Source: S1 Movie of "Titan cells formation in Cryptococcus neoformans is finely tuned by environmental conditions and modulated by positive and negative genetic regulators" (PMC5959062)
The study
The authors set up a culture protocol to obtain titan cells (cell body over 10 µm across) in the laboratory, compare them with typical cells (10 µm or less) and with titan cells from infected mouse lungs, and test which conditions and genes affect their formation.

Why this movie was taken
It is part of the basic description of the laboratory-made cells. Yeasts kept for 5 days in the protocol, a mixture of titan and typical cells, were put in fresh minimal medium in a culture dish at 30°C without shaking. The protocol's standard strain is H99O; the strain is not stated for this movie. Phase microscopy, single panel, no fluorescent marker. 'TC' marks some of the titan cells. One picture every 2 min; the printed clock (h:min:s) runs from 0 to about 13 h 20 min, although the caption says 24 h. Scale bar 100 pixels; its length in µm is not given.

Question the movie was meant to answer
What do titan cells and typical cells do in fresh medium: do they bud, how often, and what size are any cells they produce?

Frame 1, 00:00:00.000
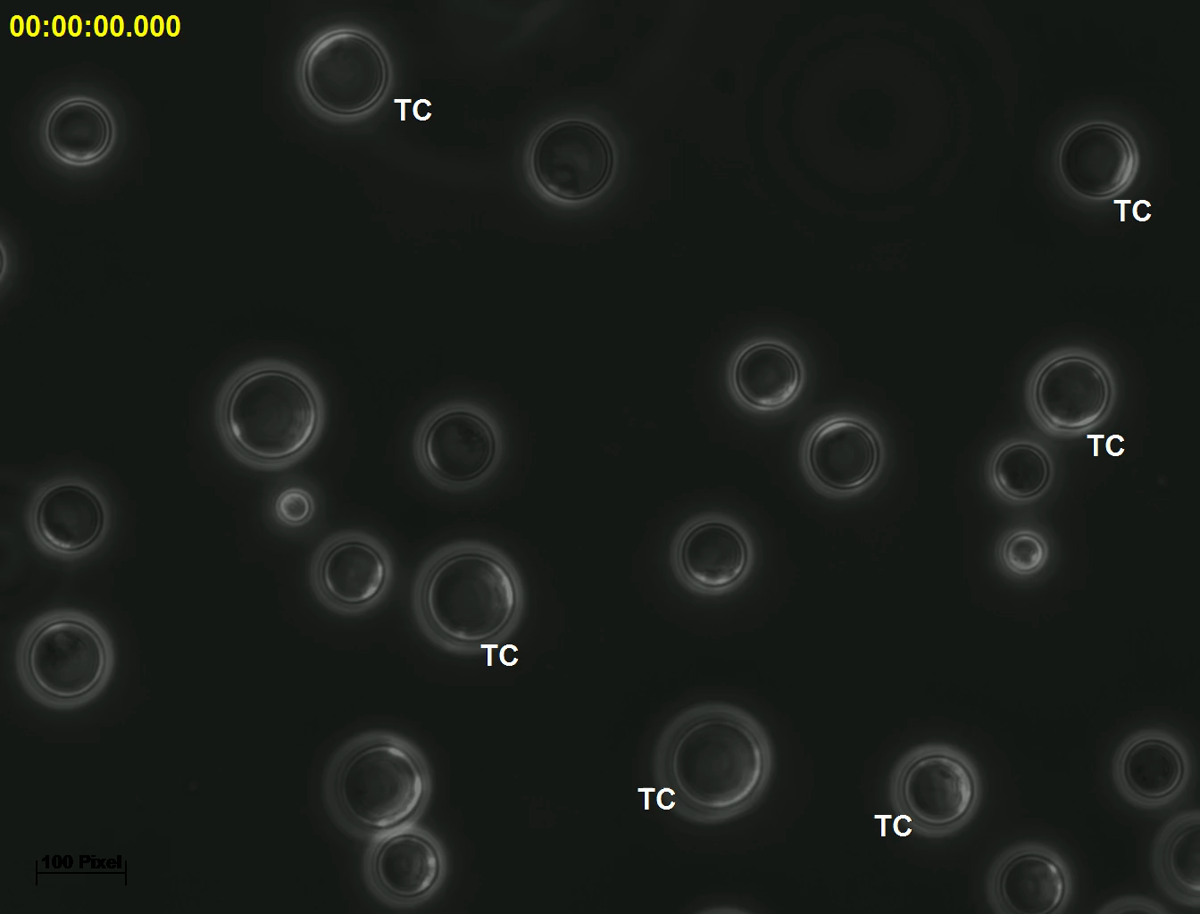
The yeasts are starting from an almost entirely unbudded state. Each is a separate round cell with an even outline, as expected of cells held back by five days in a nutrient-poor, crowded culture, though one frame cannot show whether they are arrested. Body size varies several-fold, from the labelled titan cells through many intermediates to two very small cells that could be recent daughters. One large cell touches a smaller one near the lower edge; it could be a mother with a late bud or just a neighbour.

*Cryptococcus* normally divides by budding: growth is directed to one site on the wall, a nucleus passes into the bud, and a septum separates the daughter. Titan cells, known from other work to be polyploid, have instead enlarged all round without dividing at each genome doubling. The largest bodies here have a wide, clear interior with bright material pressed against one side, which fits a big vacuole displacing the cytoplasm. A distinct wall line surrounds them, and the pale zone outside is probably capsule, although phase halo contributes.

Fresh medium restores nutrients and dilutes secreted signals. The test is whether titan cells then re-enter division, how their pace compares with typical cells, and whether their daughters are titan or typical in size.

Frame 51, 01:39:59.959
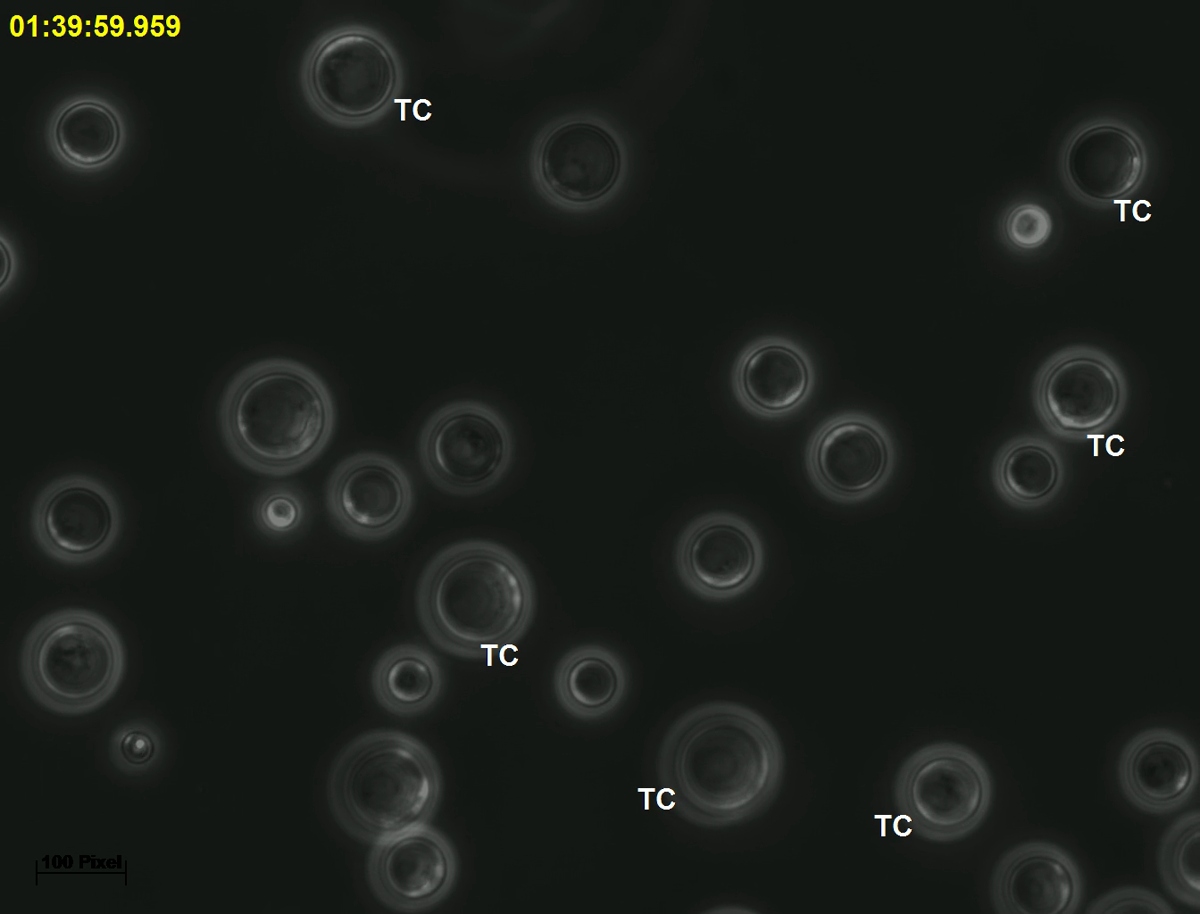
The yeasts are still in a lag: in the first 100 min no titan or typical cell shows a clear bud. A cell leaving a nutrient-poor state usually has to rebuild ribosomes, wall precursors and G1 cyclins before it commits to budding, and such preparation would look like this from outside. The cell bodies do not grow meanwhile: the wall line keeps its diameter to within about 2% in titans and unlabelled large cells alike. Only the pale zone outside it widens, mostly within the first few minutes as the cells settle, so a focus change explains it better than growth or a new capsule.

The extra cells are not offspring. The two near the central titan cell and the tiny one at lower left came in already round and separate, most likely carried or settling from the medium. One small cell travelled past several neighbours to lie beside the upper-right titan; *Cryptococcus* has no motility, so this is passive drift, and proximity alone cannot identify a daughter. The touching pair has stayed together without changing its relative size, so its relationship remains unresolved.

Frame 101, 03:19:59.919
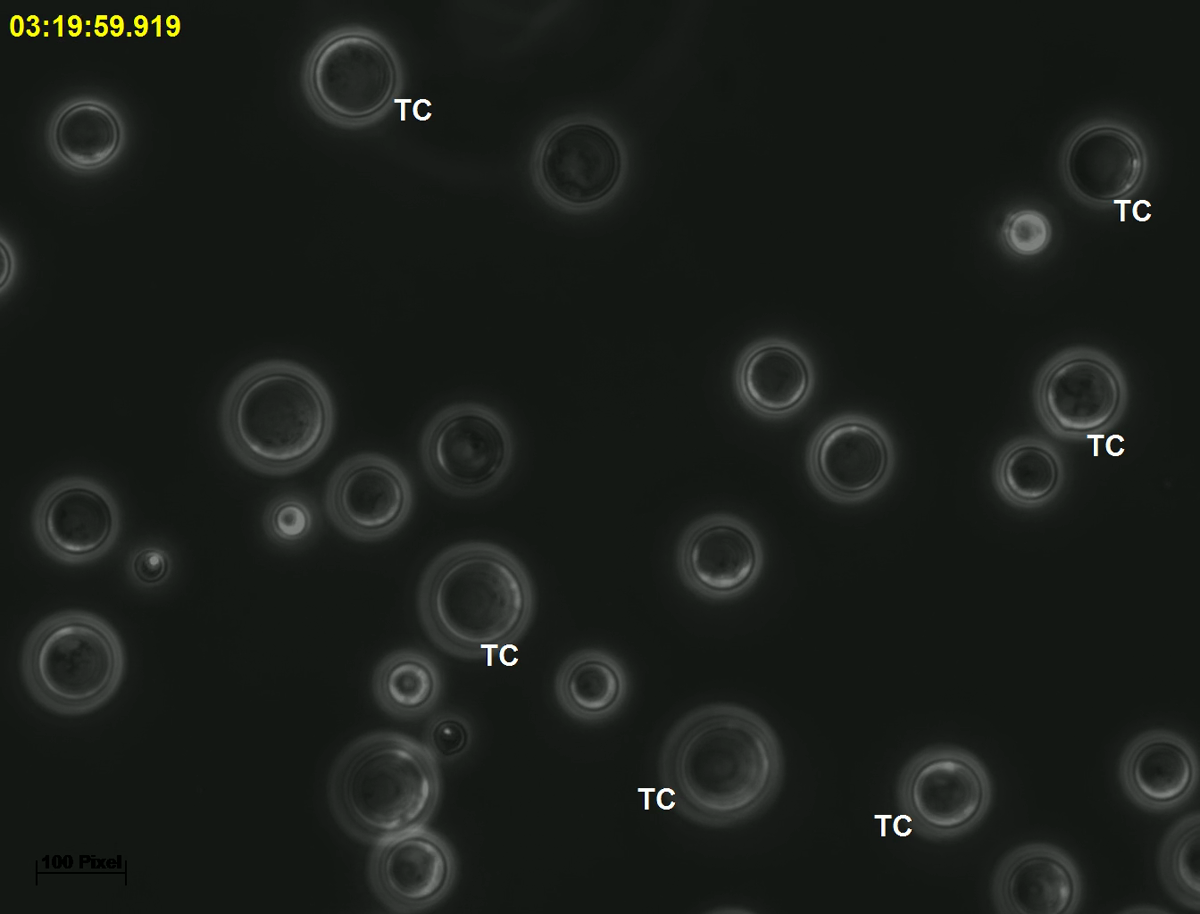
The lag is ending for one cell only. The small typical yeast beside the upper-right titan carries a tiny bump on its wall from about 3 h 14 min, still hardly more than a notch at 3 h 20 min; no titan and no other typical cell has put out a visible bud. Wall diameters have not changed over these 100 min, so no cell is using the lag to enlarge. A long lag fits cells leaving five days of nutrient limitation for minimal medium, where they must make most of their own amino acids and nucleotides, but these images cannot show the cell-cycle stage.

Inside several cells the bright material shifts along the wall, and the titan and large unlabelled interiors change texture. Cytoplasm and organelles are probably moving around the vacuole, though slow rolling of a round cell would look similar.

The tiny cell at lower left drifted up beside a mid-sized neighbour, its bright inclusion changing sides as if it tumbled. A second tiny cell arrived already separate and settled against the large member of the touching pair, so it is not that cell's bud.

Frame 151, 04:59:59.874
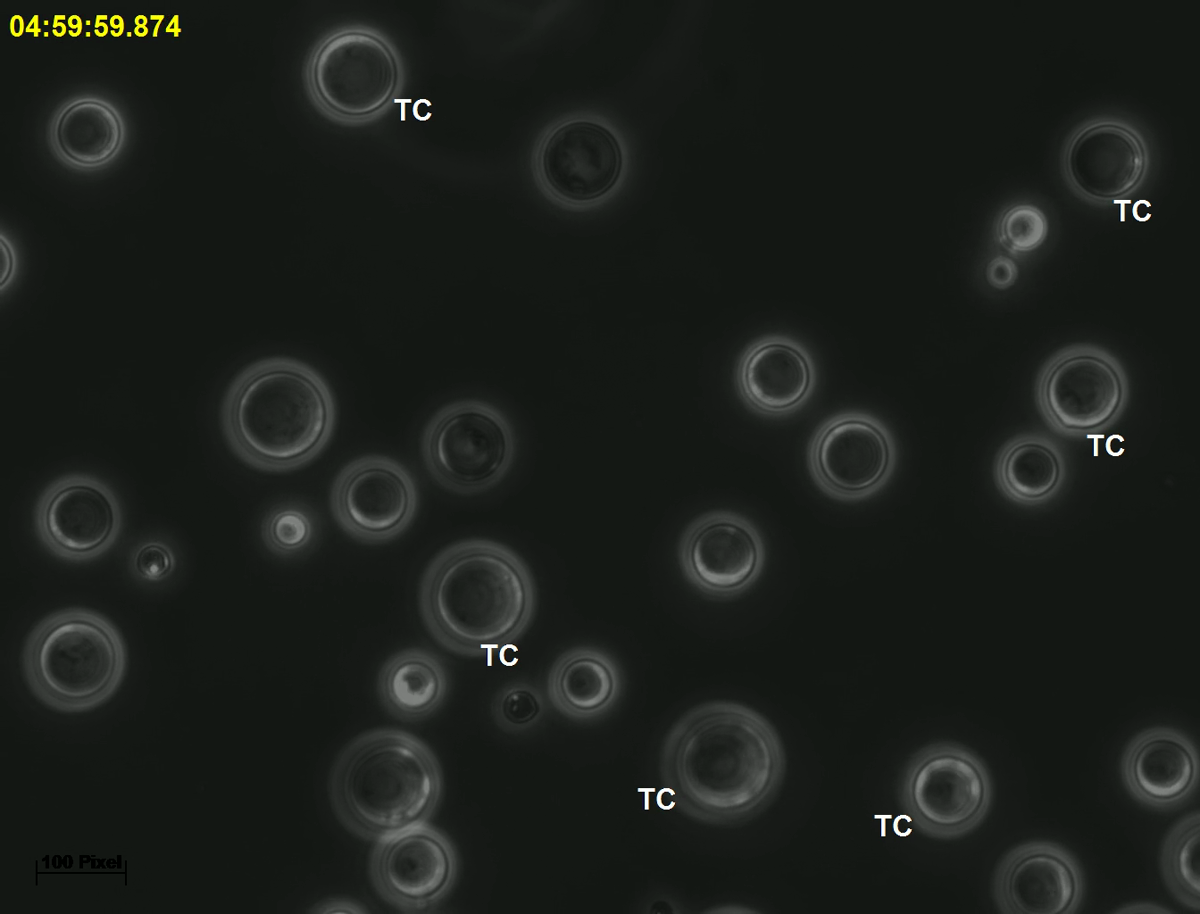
The first cell has re-entered division, and it is a typical cell: the small, bright yeast that drifted in beside the upper-right titan. The bump that appeared on its wall just before this interval enlarges into a round bud by about 3 h 40 min and turns together with the mother, which argues for an attached bud rather than a passing neighbour. By about 4 h 50 min a small round daughter lies just apart from it, so bud growth and apparent separation took roughly 95 min. A tiny projection between the two by 5 h may be a second bud, still too faint to call.

This cell's dense interior suggests more cytoplasm and less vacuole than the titans have, so it may have needed less rebuilding before committing to a bud; that is a guess from one cell. No titan shows a clear bud yet.

The tiny cell beside the large member of the touching pair drifted away to a mid-sized neighbour, confirming it was not attached. That pair remains unchanged after 5 h, making a growing bud unlikely.

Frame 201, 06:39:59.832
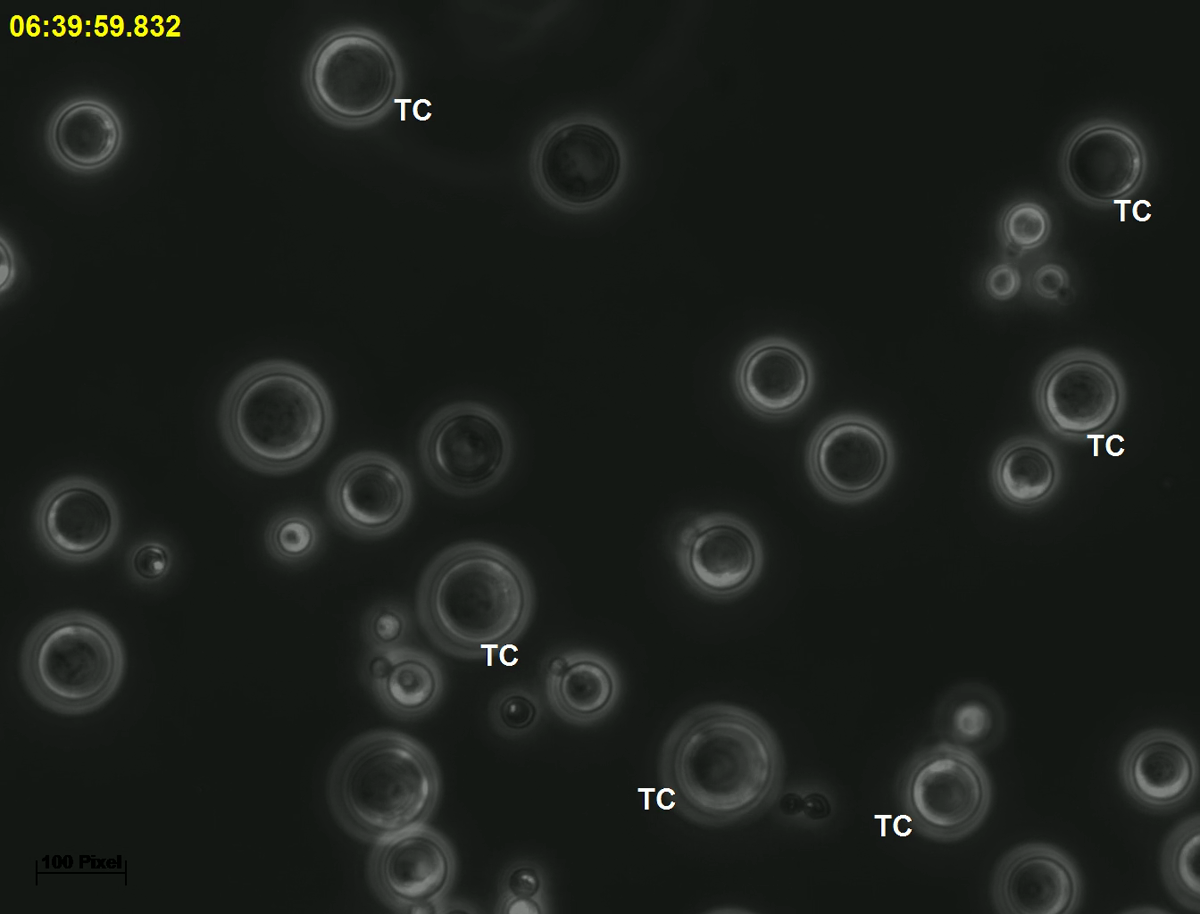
The first titan cell has now divided, and its daughter is small. The lower-right titan pushes out a bud by about 5 h 30 min; the bud swells, and by 6 h 36 min a round daughter sits apart, less than half the mother's diameter. The mother keeps its size, so the new growth goes into the bud. In other work titans have a single, highly polyploid nucleus and yield haploid, aneuploid or diploid daughters [PMC5959070]; phase images cannot show ploidy here. The other labelled titans remain unbudded.

Typical-looking cells are cycling too. The small yeast beside the upper-right titan has released a second daughter, confirming the faint projection as a bud. The cell below the central titan buds by 5 h 12 min, releases its daughter by about 6 h 24 min, then starts another bud. The smaller member of the touching pair is a live mother as well: it buds on its far side from about 5 h 04 min, just before any titan, while its large partner does not. Two more unlabelled cells have begun budding.

Bud-to-release time is thus similar, about 65 to 95 min, in this titan and these smaller cells; what differs so far is mainly when each leaves lag. The tiny pair beside the largest titan drifted in and is not its offspring.

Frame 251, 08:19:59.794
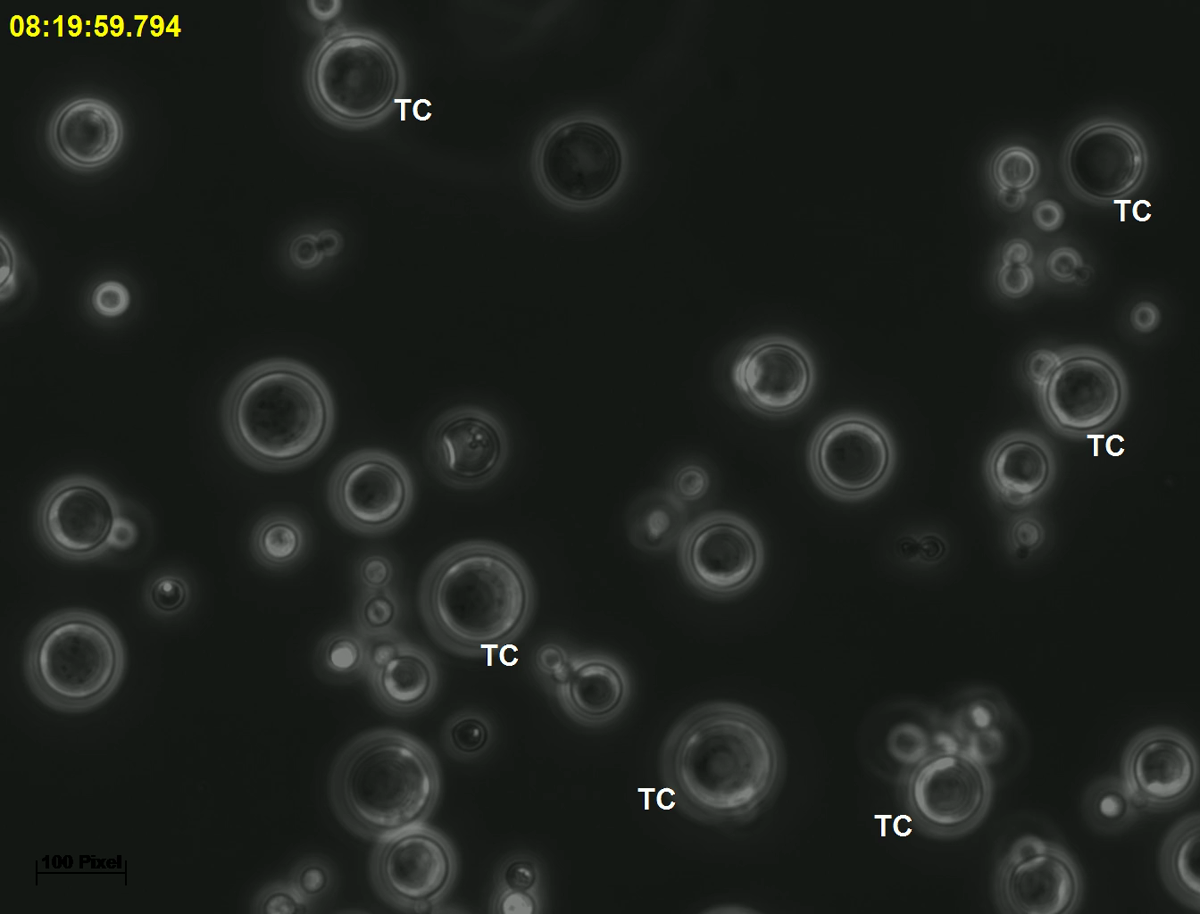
Budding has spread through the population, and daughters are now entering division themselves. The lower-right titan cycles without pause: a second bud stands at its wall by about 6 h 44 min, leaves by 7 h 50 min, and a third follows at the same place within 10 min, giving a bud every 70 to 75 min. Its first daughter begins a bud about a quarter of an hour after release, so the cluster at 8 h 20 min includes a granddaughter.

Two more titans have left lag. The uppermost buds at about 7 h, releases a small daughter by 8 h 16 min and starts again at once; the right-hand one has budded since about 7 h 48 min. Newborns vary in pace: the first daughter of the small yeast beside the upper-right titan waited over 90 min before budding. The upper-right, largest and central titans have no clear bud. In the left-hand mid-sized cell, a round spot enlarging over its body from about 6 h 52 min is a bud hidden by the mother; it emerges as a small cell at her side.

One unlabelled large cell, just above the central titan, fails instead. Granules appear inside it at about 6 h 52 min, its outline shrinks by some 12% in diameter over 20 min, and it then stays fixed. Loss of turgor, probably death, would do this.

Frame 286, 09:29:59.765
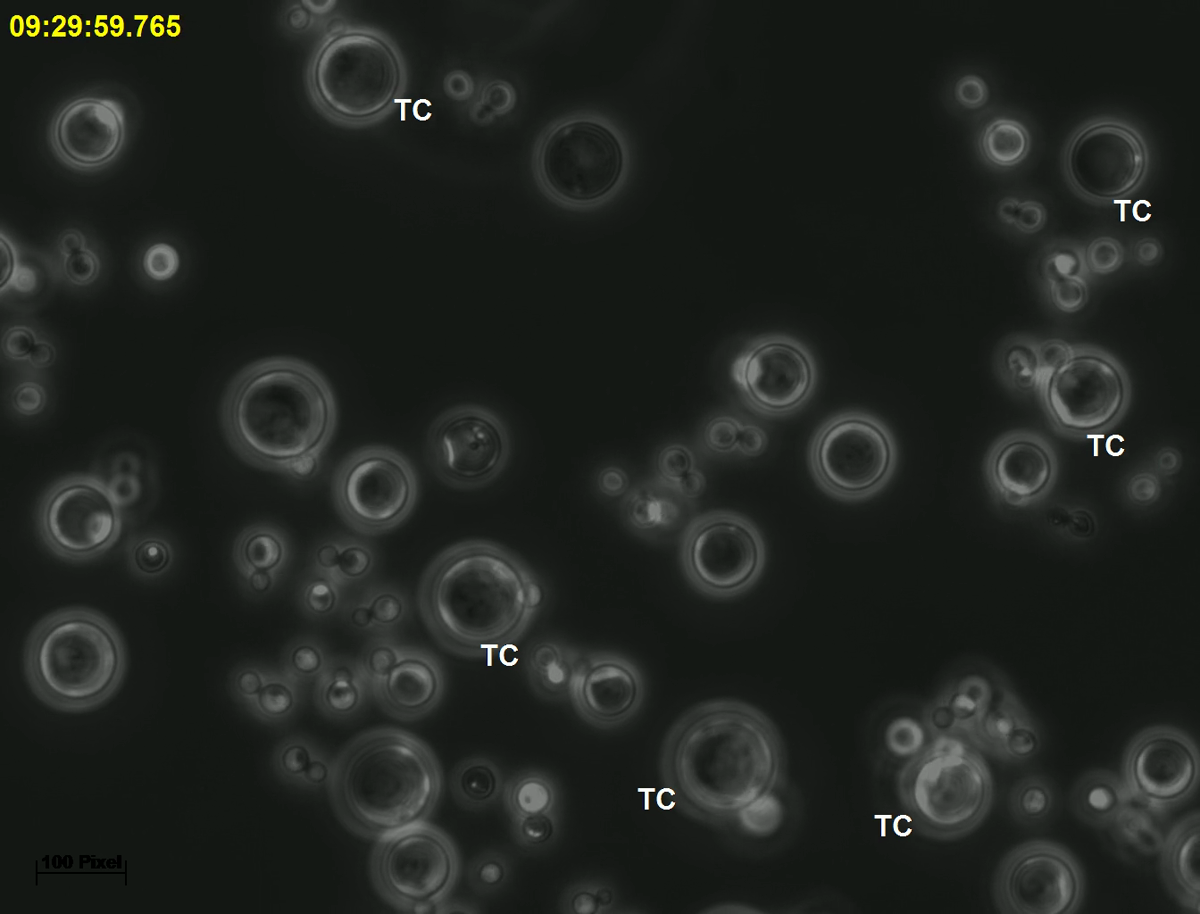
Two more labelled titans have entered division, leaving only the upper-right one without a visible bud. The largest titan carries a bud from about 8 h 22 min that is still swelling against its wall; the central titan shows a bright spot at its rim at about 8 h 44 min that becomes a small bump by 8 h 56 min. The largest unlabelled cell on the left follows at about 9 h 12 min. First buds on labelled titans have thus spread from about 5.5 to 9 h, so these cells leave lag individually, perhaps according to their reserves. Each mother keeps its diameter, and its bud is far smaller, consistent with growth confined to the bud site.

The earlier titans keep cycling: the uppermost releases its second daughter at about 9 h 14 min and has a third bud by 9 h 26 min, and the right-hand one starts a second at about 9 h 04 min, while its first daughter is pushed outward.

Numbers now rise mainly through the small cells. Around the mid-sized mother below the central titan, four small cells and buds become roughly ten, many bearing their own buds, as expected when many newborns divide within an hour of release.

The small cells beside the uppermost titan drifted in as a budding pair, so they should not be counted as its daughters.

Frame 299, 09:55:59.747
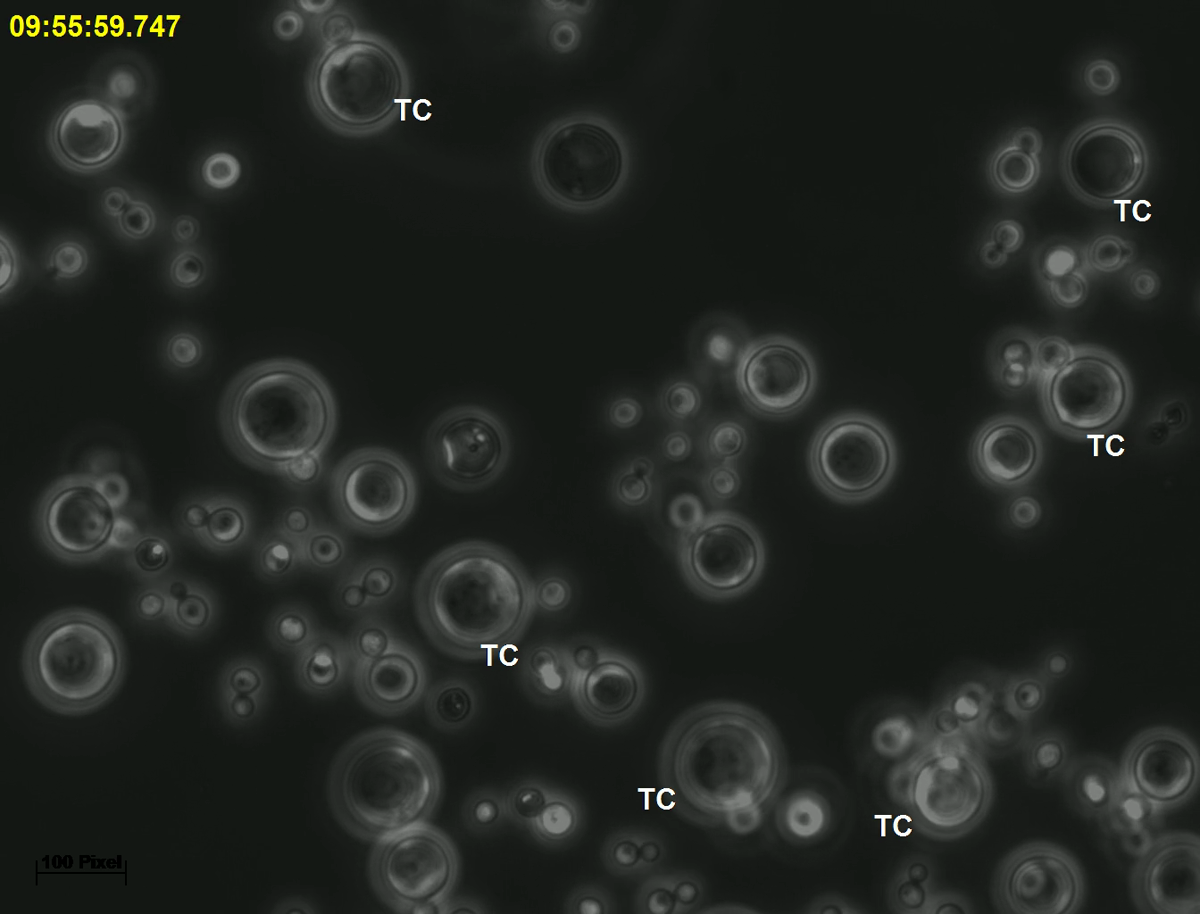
The largest titan completes a budding cycle and immediately starts another. Its bud, first seen at 8 h 22 min, comes away at about 9 h 40 min, and within two or three minutes a second, smaller bud stands at the same place on the wall. The nearly 80 min from visible bud to separation lies within the range of the smaller yeasts, so the longest delay was leaving lag rather than making the bud. The mother does not visibly roll, so the same site really is used again, probably through persisting polarity landmarks.

The central titan has also released its daughter. The bud sits tight on the wall until about 9 h 46 min, then jumps outward, leaving a smooth rim and a clear gap; a bud of about 50 min made a daughter only some 30% of its mother's diameter. Neither mother visibly shrinks, and the upper-right titan remains without a visible bud.

Several mid-sized yeasts also release daughters, including the upper-left one, whose bright rim spot proves to have been a partly hidden bud. Small budding pairs come apart, raising numbers, although the string at far left drifted in and is not local growth.

